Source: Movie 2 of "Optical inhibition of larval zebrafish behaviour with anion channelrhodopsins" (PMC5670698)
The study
The authors made transgenic zebrafish carrying the light-gated anion channels GtACR1 or GtACR2, tagged with eYFP, and expressed them in spinal neurons with a GAL4 driver (GAL4s1020t). They use the spontaneous coiling of embryos about one day old to test what light does to behaviour when these channels are present.

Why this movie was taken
It is the control recording. The embryos do not express GtACR1 (the controls in the study are siblings without eYFP). They are about 24 h old, still inside their round chorions, in a glass dish on a stereomicroscope with transmitted light. The image is greyscale, with no fluorescent marker; a single panel shows 15 embryos. Recordings in this assay last 45 s, with LED light on from 15 s to 30 s; here green light (peak 525 nm) at 10 µW/mm2. In the companion movie a green dot at the bottom left marks the light period; it is not stated whether this movie has the same mark. No scale bar is given.

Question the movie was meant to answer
Does green light by itself change the spontaneous movement of embryos that lack the channel, during or after illumination?

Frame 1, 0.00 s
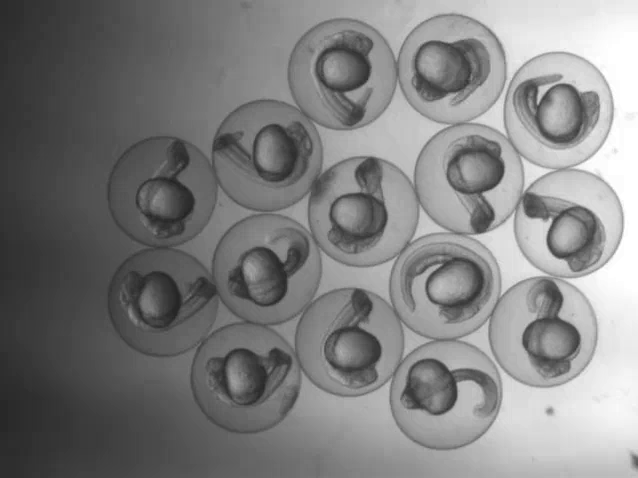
Each of these 15 embryos, about a day old, carries a young spinal motor circuit that drives spontaneous coiling, and none carries the GtACR1 channel. In zebrafish generally, this early rhythm arises within the spinal cord: pacemaker interneurons electrically coupled to motor neurons depolarise in bursts, and the axial muscle on one side contracts, bending the trunk and tail. Neither brain input nor sensory input is needed. By 24 h coiling is usually an occasional event, below its earlier peak rate, and single coils begin to be joined by double coils, one on each side within about a second, which need new glutamatergic synapses (PMC8492062).

The experiment asks whether green light alone, due at 15–30 s, alters this rhythm. That is a real possibility: in other work light somewhat reduced coiling even in opsin-negative embryos of 24–27 h (PMC7170653), probably through a native spinal opsin such as VALopA. Any such response would have to be separated from an effect of GtACR1.

By the protocol, the embryos are now in their pre-light baseline. All remain inside intact chorions, each with a large yolk and a tail already free of it. Some tails wrap along the yolk, while others bend or hook at the tip. A single frame cannot distinguish active contraction from resting curvature, so the coming frames must establish the baseline.

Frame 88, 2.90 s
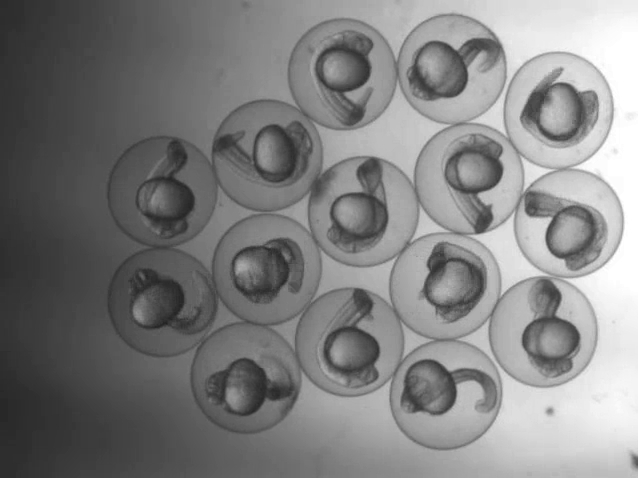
The motor circuits are firing bursts in individual embryos, giving a lively baseline before the scheduled light. Nine of the 15 move clearly, which argues for an intrinsic rhythm rather than a response to green light.

The embryo whose tail was pressed beside its yolk at the start was evidently already in a coil; its tail swings out within about half a second and then stays out. The lowest embryo sweeps its tail in and back between 0.5 and 1.2 s, and the lower central one folds its tail from 1.0 s and has it back by about 2.0 s. The bottom-left embryo turns over from 1.3 s and settles in a new posture, so contraction can also roll the body within the chorion. The right-edge embryo draws its trunk tightly against the yolk at 2.40 s and has largely re-extended by 2.90 s, consistent with a brief one-sided contraction followed by relaxation.

Four more are displaced or bent at 2.90 s, having started between about 2.4 and 2.9 s. That clustering could be chance or mechanical disturbance, though their staggered starts and still neighbours make a dish-wide jolt less likely. The other six hold steady bends, probably their resting posture between bursts.

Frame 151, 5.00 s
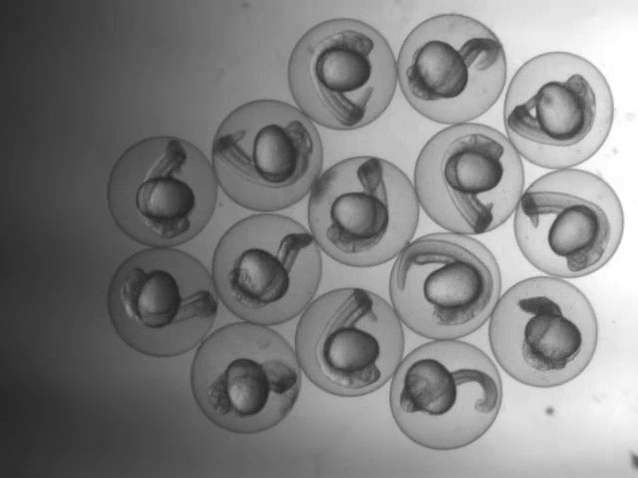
The four embryos caught bent at 2.90 s are now in the relaxation phase of their coils. Motor drive to the contracted side has probably ended, leaving muscle relaxation and the elastic stiffness of the notochord and trunk to open the body. The tail of the embryo beside the right-hand group's centre is nearly free of the yolk by 3.60 s and steady from 3.93 s. Its upper-right neighbour opens more slowly, its tail still folded against the chorion. The two on the left swing their tails out over about 1 to 1.5 s. In the lower of these the body does not simply reopen: bent one way at 2.7–2.8 s, it swings back past its resting line by 3.3 s, head and yolk turning with it, before settling. That overshoot may be a second coil on the other side, as in the double coils known at this age, although body roll could add to it.

By 4.30–4.67 s nearly all the embryos are still, as expected between bursts. Then the lower-right embryo bends abruptly by 5.00 s while its neighbours barely move. This solitary onset favours independently firing spinal circuits over a shared disturbance, although it cannot explain the earlier cluster. All of this is still pre-light baseline.

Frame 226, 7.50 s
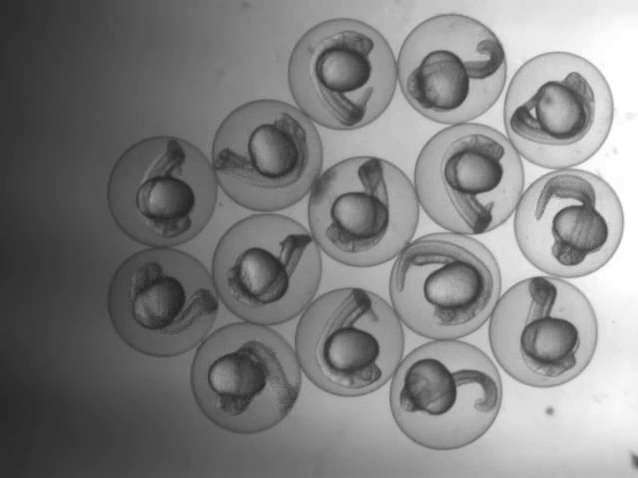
The spinal circuits fire another round of bursts, with six of the 15 embryos coiling or recovering while the other nine make no large movement. The lower-right embryo, sharply bent at 5.00 s, has its tail out by 5.40 s, then its body turns more slowly as it settles. The embryo at the top, second from the left, folds its tail back toward the yolk by 5.40 s, reopens it by 5.83 s and keeps a new hooked posture. This fast bend and slower recovery fit a brief motor burst followed by muscle relaxation and elastic recoil.

After a quieter second, the upper-left embryo coils by 7.07 s and has its tail out again by 7.50 s. The right-edge embryo and two on the lower left bend or roll by 7.50 s. The right-edge embryo last coiled near 2.40 s, so its circuit has probably recharged in about 5 s. The new cluster includes embryos far apart beside still ones, so chance overlap of independent rhythms is plausible. It also shows that such clusters arise before the scheduled light.

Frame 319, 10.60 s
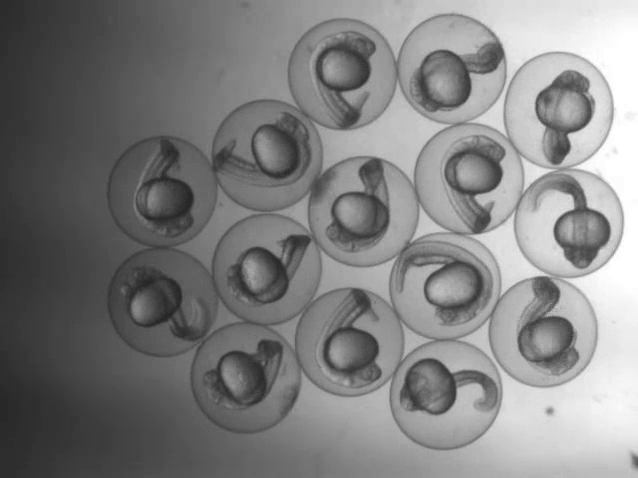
The spinal circuits keep bursting in staggered fashion, still before the scheduled light. The three embryos caught moving at 7.50 s now recover: the two on the lower left swing their tails out by about 8.0 to 8.5 s, while the right-edge embryo opens its tail by 8.00 s and turns more slowly until about 9.5 s.

New coils then appear one by one. The top embryo shortens its tail at 8.53 s and has it back by 9.07 s; the upper of the two far-left embryos does the same from 9.07 to 9.57 s. The upper-right embryo, motionless with its tail tucked since 7.50 s, coils by 9.07 s, rolls, and extends its tail by 10.60 s. That long still bend was therefore probably a passive posture held by the chorion, not sustained contraction.

The lower-right embryo shifts again at 10.60 s; if this is a coil, its cycle is about 5.6 s, close to the right-edge embryo's. The staggered onsets favour independent rhythms.

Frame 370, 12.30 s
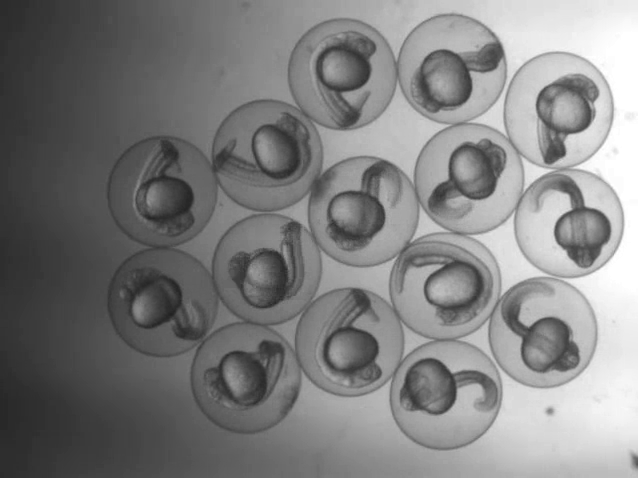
The spinal circuits of three more embryos complete bursts, and a fourth begins to move, all before the scheduled light. The lower-right embryo's shift at 10.60 s is now confirmed as a coil: its trunk swings over and its body rolls by 10.87 s, then it holds a new hooked posture from about 11.2 s. Its roughly 5.7 s cycle therefore stands, though from only one interval.

The embryo near the group's centre and its upper-right neighbour start within the same tenth of a second, near 11.1 s. The neighbour has its tail curled in a new position by 11.5 s. The central embryo bends tightly around its yolk, holds that bend from about 11.3 to 11.6 s, then kicks its tail over and recurves it the other way by 12.0 s. This two-step movement is probably a double coil, one burst on each side. Their joint start may be chance; a nudge through touching chorions is possible, but the embryo just below both stays still.

The upper-right embryo turns slowly without another clear bend, probably passive settling after its coil. By 12.30 s the left-central embryo has rolled and shifted its tail, probably a new burst.

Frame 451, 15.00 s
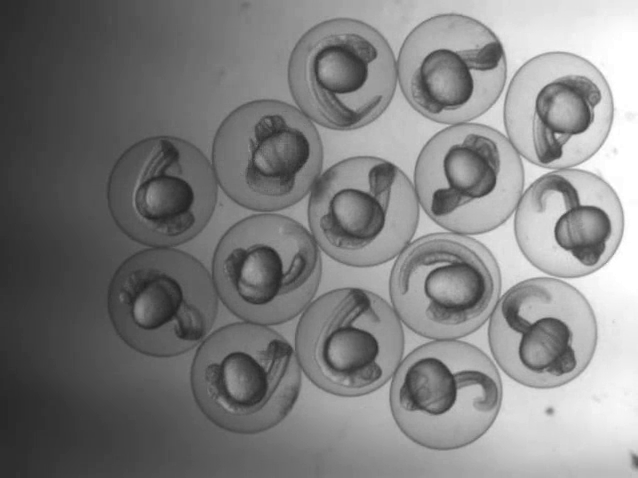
The spinal circuits of separate embryos keep firing in turn up to the scheduled light onset, completing a baseline of about 25 coil onsets in 15 s in which every embryo fires at least once. The left-central embryo's burst is confirmed: its body rolls by 12.73 s and its tail settles into a new curl by about 13.2 s. The embryo just right of centre and the left-hand top one both start near 13.3 s; the first draws in its long tail and has largely re-extended it by 14.53 s, while the second, not its neighbour, bends and settles into a wider hook. The lower-left embryo follows, its tail pulled in at 14.10 s and out again by 14.53 s.

At 15.00 s the second embryo from the left in the upper part of the group is strongly bent and turned. It starts moving at about 14.7 s, before the light, so its coil cannot be credited to it. The other embryos show no shared startle or arrest.

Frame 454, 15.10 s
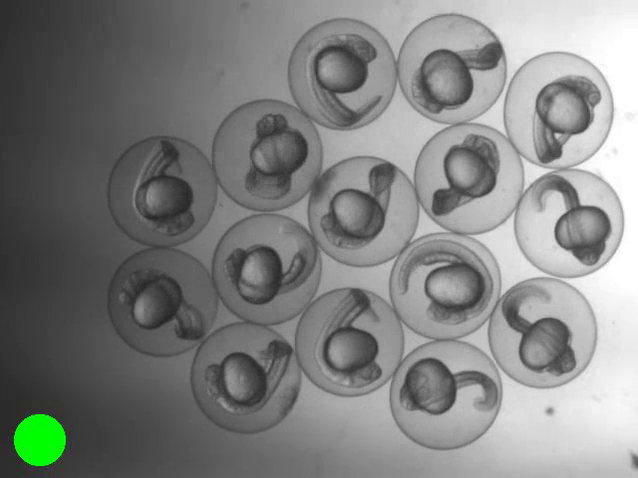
The spinal circuits show no immediate response to green light, whose onset is marked by the dot present at 15.07 s. In the first tenth of a second, 14 of the 15 embryos keep their posture, with no shared twitch. Only the second embryo from the left in the upper part of the group moves slightly, its yolk and bent trunk turning a little further. It was already strongly bent at 15.00 s, so this is most simply the continuation of its spontaneous coil.

This interval mainly tests for a very fast reaction. A light-gated channel would open within milliseconds, but these embryos have none. A native opsin such as VALopA signals through G proteins, so any suppression could take longer to appear. Stillness here cannot show suppression either, because most embryos are normally quiet at any instant. The test is whether new coils keep starting over the next seconds.

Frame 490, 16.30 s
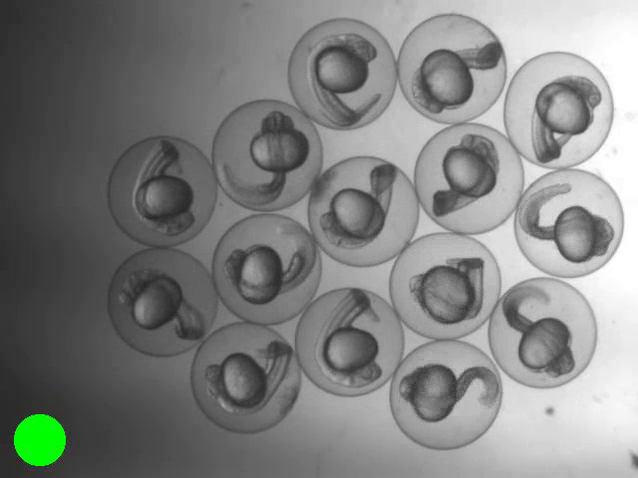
The spinal circuits keep starting new bursts under green light, so the rhythm has not been arrested in its first 1.3 s. The embryo already bent at light onset relaxes: its tail is out by 15.30 s and settled in an arc by about 15.7 s. The embryo just right of centre, still at 15.20 s, begins to coil by 15.30 s and has its long tail pulled in by 15.6 s, only about 2 s after its previous coil began. The tail opens by 16.10 s as the body rolls, then folds again by 16.30 s. This second fast movement is probably a second contraction, as in a double coil, though the roll may help press the tail against the chorion.

The right-edge embryo starts by 15.9 s and the lowest by 16.2 s, while the one between these three stays still. A start 0.2–0.3 s after light onset could look evoked, but three onsets in 1.3 s are close to the two expected at the baseline pace. Staggered onsets and 11 quiet embryos argue against a shared light-evoked startle. Slower opsin-mediated suppression remains possible.

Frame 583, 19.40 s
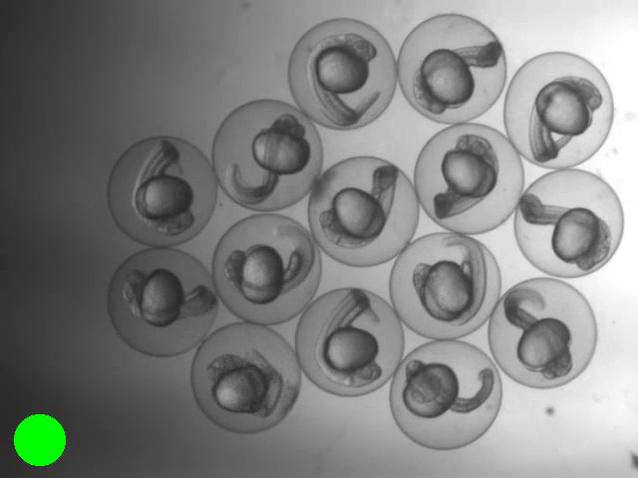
The spinal circuits still start new bursts more than four seconds into the green light, so illumination has not silenced the rhythm. The lower far-left embryo, nearly still until about 17.3 s, turns over and moves its tail by 17.87 s. The embryo at the bottom left is still at 18.87 s but strongly bent by 19.40 s. These separated onsets again look like independent circuits rather than a shared response.

Coils already under way also finish normally. The lowest embryo lifts its tail beside the yolk by 16.6 s, folds it further from 17.1 to 17.5 s, perhaps with renewed motor drive, has it out by 17.87 s and then settles, so the trunk reopens under light. The embryo just right of centre re-extends its folded tail by 16.80 s and stays still. The right-edge embryo and the second from the left turn more slowly, probably by passive settling.

Two new onsets in about 3 s compare with about five at the average baseline pace, but some baseline stretches were as slow, so this is too few to show partial, opsin-mediated slowing.

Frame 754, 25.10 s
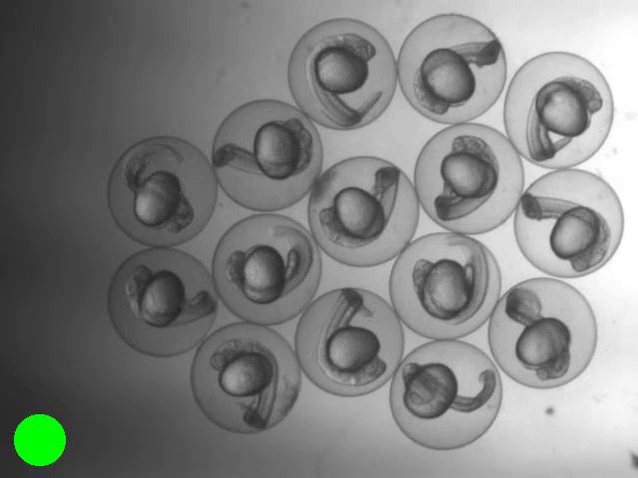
The spinal circuits go on firing ten seconds into the green light, so it neither silences nor synchronises them, although the pace is slower. No embryo starts a coil between about 19.1 and 22.2 s, longer than any gap at baseline. Then four start one after another: the second from the left by 22.2 s, the left-hand top embryo, which folds its tail briefly and reopens it by about 23.4 s, the lower central embryo by 23.1 s, and the upper far-left embryo, which rolls and curls its tail from 24.4 s. The second from the left last coiled just before light onset, so its circuit has recharged and fired again under illumination.

The bottom-left embryo folds and reopens its tail about three times from 19.2 s until it is out by about 21.4 s, probably repeated bursts in one long episode. Light therefore does not cut motor drive short. The lower central embryo reopens normally by 24.13 s.

Nine onsets in 10 s of light are a little over half the baseline pace. Partial VALopA-mediated suppression could do this, but so could chance. The lower-right embryo only drifts slowly, so its earlier 5.7 s interval was not a fixed cycle.

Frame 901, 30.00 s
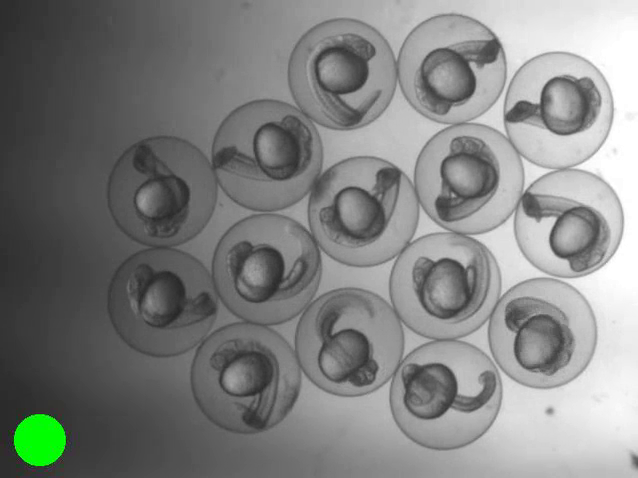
The spinal circuits keep firing to the scheduled end of the green light, with four new onsets in about 5 s. The left-central embryo coils by 25.93 s and has reopened by 26.73 s. The upper-right embryo rolls and folds its trunk by 26.9 s, begins to open at 27.2 s, folds again the same way by 27.5 s and then reopens over the next 1 to 2 s, so it probably fires two bursts in succession. The lower central embryo, still at 27.53 s, has turned over by 28.37 s. It last coiled near 23.1 s, so its circuit recharged and fired again within about 5 s, all under light.

The lower-right embryo starts to bend at about 29.7 s, while the dot is still on, so this coil is not a rebound from light-off.

Thirteen onsets in 15 s of light compare with 25 in the same time before it, and three embryos never coil under light. There is no progressive silencing. Mild VALopA-mediated suppression or chance could explain the lower pace; the post-light period can test for recovery.

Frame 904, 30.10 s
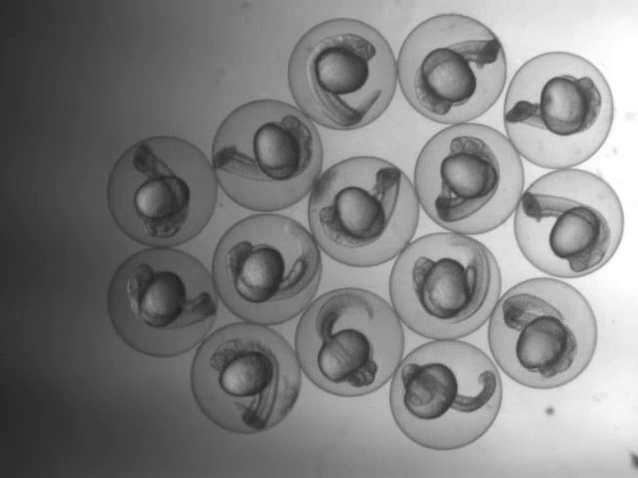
The spinal circuits show no immediate off-response as the green light ends, with the dot gone by 30.07 s. Fourteen of the 15 embryos hold their posture across the switch, with no shared twitch or burst. Only the lower-right embryo moves: its yolk and head shift slightly and its folded tail broadens into view as the trunk turns. It was already bent under light, so this is most simply its spontaneous coil running on, whether still contracting or starting to reopen.

A tenth of a second tests only for a very fast rebound. In other work, embryos whose neurons were silenced with light-gated tools often coil together soon after light-off, once circuits held quiet are released. These embryos lack the channel and kept coiling in light, so no such strong synchrony is expected. If VALopA caused the mild slowing, recovery could take seconds because its G-protein signal must decay, so the coming frames are the real test.

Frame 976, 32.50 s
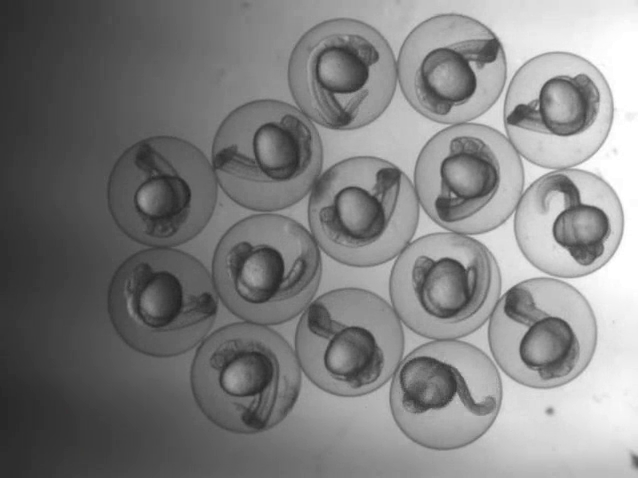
The spinal circuits resume brisk, staggered bursting after the green light, with five new onsets in about 2.4 s and no synchronized rebound. The right-edge embryo, still at 30.10 s, has turned by 30.50 s and rolled to a curved-tail posture by 30.90 s, probably through a brief contraction followed by passive settling. The lower central embryo starts at about 30.6 s, swings its tail over and settles by 31.70 s, only about 3 s after its previous coil, so recharging can be quick. The lower far-left embryo pulls its tail in by 31.0 s and has it out again by about 31.4 s. The left-hand top embryo bends from 31.7 s, and the lowest swings its tail over and rolls by 32.50 s.

The lower-right embryo, bent at light-off, mostly settles by 30.90 s, which supports its coil simply running to completion.

This pace is at least that of baseline and more than twice that under light. Release from mild VALopA-mediated suppression is possible, but the onsets are spread over 2 s in five of 15 embryos, and five events are few.

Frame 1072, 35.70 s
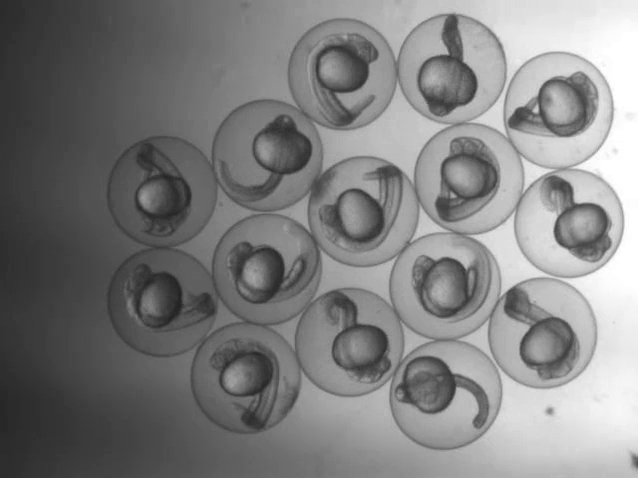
The spinal circuits keep up their staggered bursting more than five seconds after the green light, with four new coils in 3.2 s and no synchronized rebound. The embryo near the group's centre draws its tail against the yolk and rolls by 33.03 s, then largely reopens by 34.10 s. The second from the left and the lower central embryo are both still at 33.57 s and turned by 34.10 s. The embryo between them stays still, so chance overlap is more likely than a jolt. The lower central embryo last coiled about 3 s earlier, again a short recharge. The right-hand top embryo bends by 35.17 s and has its tail out by 35.70 s.

The lowest embryo finishes its roll by 33.03 s, while the right-edge embryo turns slowly, probably settling passively.

Nine onsets in the 5.6 s since light-off match the baseline pace and are nearly twice the pace under light. That is the pattern expected if a native opsin had mildly slowed the rhythm and then released it, but it is one light period in one dish, so chance remains possible.

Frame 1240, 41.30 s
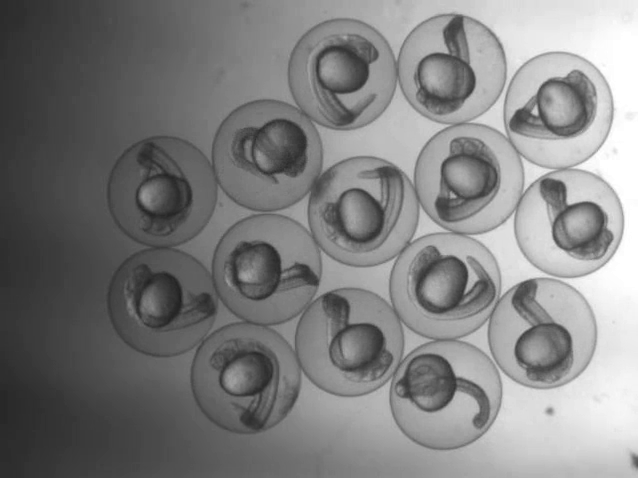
The spinal circuits keep bursting independently more than ten seconds after the green light, but the pace falls again, with four coils in 5.6 s. The lower-right embryo fires the longest alternating episode so far: its tail bends to one side by 36.5 s, to the other by 36.9 s, back by 37.3 s and over again by 37.7 s, its head swinging oppositely each time. Four bends of about 0.4 s each fit bursts that switch between left and right, beyond the double coil known at this age. In other work glycinergic inhibition normally limits such runs, since blocking it gives triple or quadruple coils (PMC8492062).

The left-central embryo coils from 37.7 s and has its tail out again by about 38.9 s. The embryo just right of centre starts at 39.0 s and has reopened by 40.37 s. The second from the left, still at 40.37 s, is tightly coiled at 41.30 s, about 7 s after its last burst. The right-hand top, right-edge and lower central embryos turn only gradually, consistent with passive settling.

This pace is as low as that under light, which weakens the earlier hint of release from VALopA suppression: random variation alone can slow the dish.

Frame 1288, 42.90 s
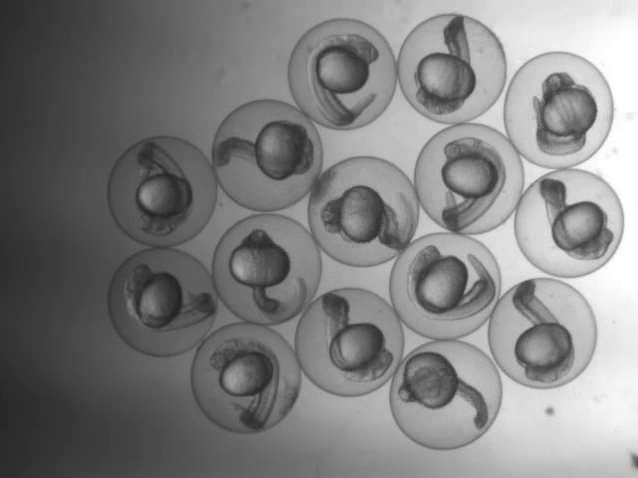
The spinal circuits fire a dense but staggered run of bursts about 12 s after light-off, with five new coils in 1.6 s. The left-central embryo starts by 41.4 s, draws its tail in by 41.83 s and has it out in a new direction by 42.10 s. The upper-right neighbour of the central embryo is still at 41.57 s, tightly bent at 41.83 s and mostly reopened by 42.10 s, so the main contraction and recoil take only about half a second. The central embryo begins at about 42.35 s and rolls as its trunk bends; the upper-right embryo follows at 42.63 s and is still tightly bent at 42.90 s. The lowest embryo is just beginning, its trunk turning and its tail straightening from 42.8 s. The second from the left, coiled at 41.30 s, has its tail out by 41.57 s.

The nine other embryos hold posture. A run this dense is within what independently firing circuits produce by chance, and such a swing in pace long after the light shows that the slower stretches need no VALopA suppression to explain them, though they do not exclude it.

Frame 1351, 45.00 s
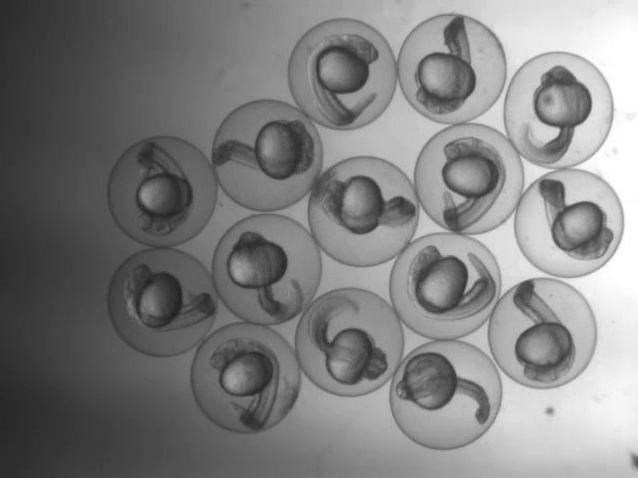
The spinal circuits end the recording still bursting in turn, with one coil finishing, one new coil and then about 1.5 s without a new onset. The lowest embryo, already under way at 42.90 s, loops its tail toward the yolk by 43.27 s and reopens it by 43.60 to 43.93 s, a brief contraction followed by recoil. The lower central embryo, still at 43.27 s, has turned over with its tail in a wide arc by 43.60 s, then only settles. Its intervals have ranged from about 3 s to 22 s, so its bursting is irregular. The upper-right embryo has its tail out by 43.27 s, while the central one unbends and turns slowly, probably passively.

Across the movie, green light neither stops nor synchronises coiling in embryos without GtACR1, and no collective rebound follows. Strong arrest in channel-expressing siblings under the same light could therefore be credited to the channel. Onsets number 25 before, 13 during and 19 after the light. That dip is suggestive of mild slowing, perhaps through VALopA, but it lies near the edge of what chance gives in one dish, and the pace also swings after the light.

